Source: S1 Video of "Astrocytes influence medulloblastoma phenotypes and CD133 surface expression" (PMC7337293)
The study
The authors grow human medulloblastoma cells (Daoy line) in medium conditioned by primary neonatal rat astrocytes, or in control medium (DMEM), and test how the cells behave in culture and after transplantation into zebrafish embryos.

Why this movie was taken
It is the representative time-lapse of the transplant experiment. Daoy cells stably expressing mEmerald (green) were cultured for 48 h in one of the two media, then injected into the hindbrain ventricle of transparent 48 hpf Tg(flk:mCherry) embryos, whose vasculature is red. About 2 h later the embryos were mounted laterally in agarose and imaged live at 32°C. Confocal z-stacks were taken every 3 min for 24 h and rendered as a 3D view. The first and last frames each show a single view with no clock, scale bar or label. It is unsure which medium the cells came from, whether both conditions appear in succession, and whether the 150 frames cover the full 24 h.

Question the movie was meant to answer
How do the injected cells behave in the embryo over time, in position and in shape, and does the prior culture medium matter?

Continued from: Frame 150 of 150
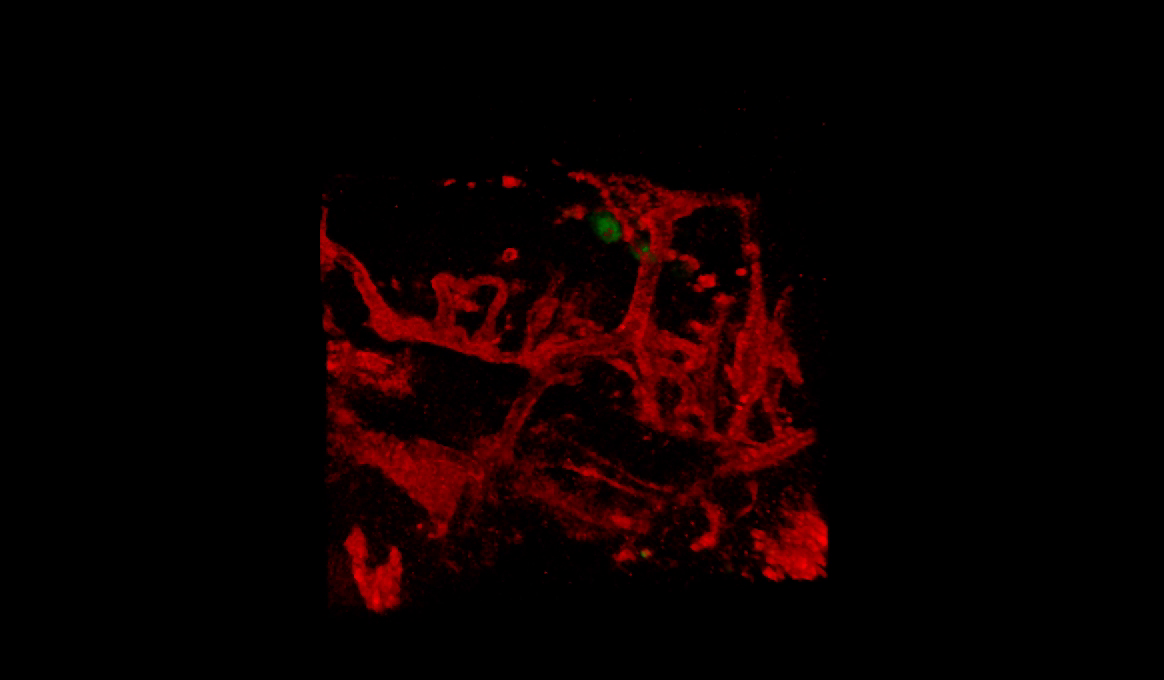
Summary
Human tumour cells in the hindbrain ventricle must adhere and polarise before they can invade, in a host with functioning innate but immature adaptive immunity. Times are uncertain: 150 frames span about 7.5 h at 3 min each, or 24 h if the whole recording is shown. The Daoy cells began as a compact, rounded clump. By frame 36 (1.8 or 5.6 h) gaps had opened between them, suggesting weak mutual adhesion. Between frames 73 and 115 (3.6–5.7 or 11.7–18.4 h) a middle cell and the large body each moved about one to one and a half cell widths toward the broad vessel, probably the near-side posterior cerebral vein, while the vessels and the ventral cell stayed nearly still. A perivascular tumour cell, present from frame 1, slid about one cell width ventrally along that vessel (frames 87–125). The graft arched, then resolved into rounded cells (frame 122) and a loose chain, so single-cell spreading was probably overstated. Motile mCherry-bright cells, probably macrophage-like, repeatedly visited, and the outermost tumour cell lost about 80% of its mEmerald in seven frames (133–140). Visible graft area fell to roughly a third of its starting value by the last ten frames, more than the vessels' own fading. A thin vessel closed into a loop round the perivascular cell (frames 56–72), and central sprouts lengthened (43–62). Head tilts, especially at frames 31–32, 117 and 138–150, moved tissue passively and caused many brief losses.

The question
The movie answers it partly for behaviour and not at all for medium. In shape, tumour cells stayed mostly rounded, loosening from a clump into a chain, with ambiguous elongation (81–117) likely to include overlapping cells. In position, some made gradual, real displacements toward the broad vessel while the vessels moved only a few pixels, so tilt does not explain them; crawling, pushing by neighbours and ventricular drift cannot be separated, and penetration of tissue is not shown. Later selective loss of the outer cell exaggerates the shift of the remaining signal. No label or visible second condition allows control and astrocyte-conditioned cells to be compared.

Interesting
1. Motile mCherry-bright cells visit the graft (frames 10–150), and the outer tumour cell fades as mCherry overlaps it (133–147). This could mean innate surveillance and occasional uptake. Motility is fairly certain; identity and uptake are not. Other grafts differ: macrophages rapidly engulfed human blood stem cells (PMC11063059), whereas microglia touched but did not eat two glioblastoma lines (PMC5124743). Test with a macrophage reporter such as mpeg1, single z-planes, a tumour death sensor and macrophage depletion.

2. Tumour cells gather beside the broad vessel, where the dorsal longitudinal and posterior cerebral veins normally build the choroid plexus network (PMC7840183). This could reflect perivascular attraction, adhesion to the plexus surface, or simple settling in that part of the ventricle. The displacement is fairly certain; its cause is not. Test by tracking nuclear-labelled cells in 3D after registration to the vessels, with inert beads as a control and in embryos lacking plexus vessels.

3. Tiny spots with apparent mEmerald and mCherry overlap lie far ventral to the graft (around frames 36, 120–130 and 150). They could be disseminated tumour fragments, host cells carrying debris, or autofluorescence. Confidence is very low. Test with uninjected embryos, spectral imaging and human-specific antibody staining.

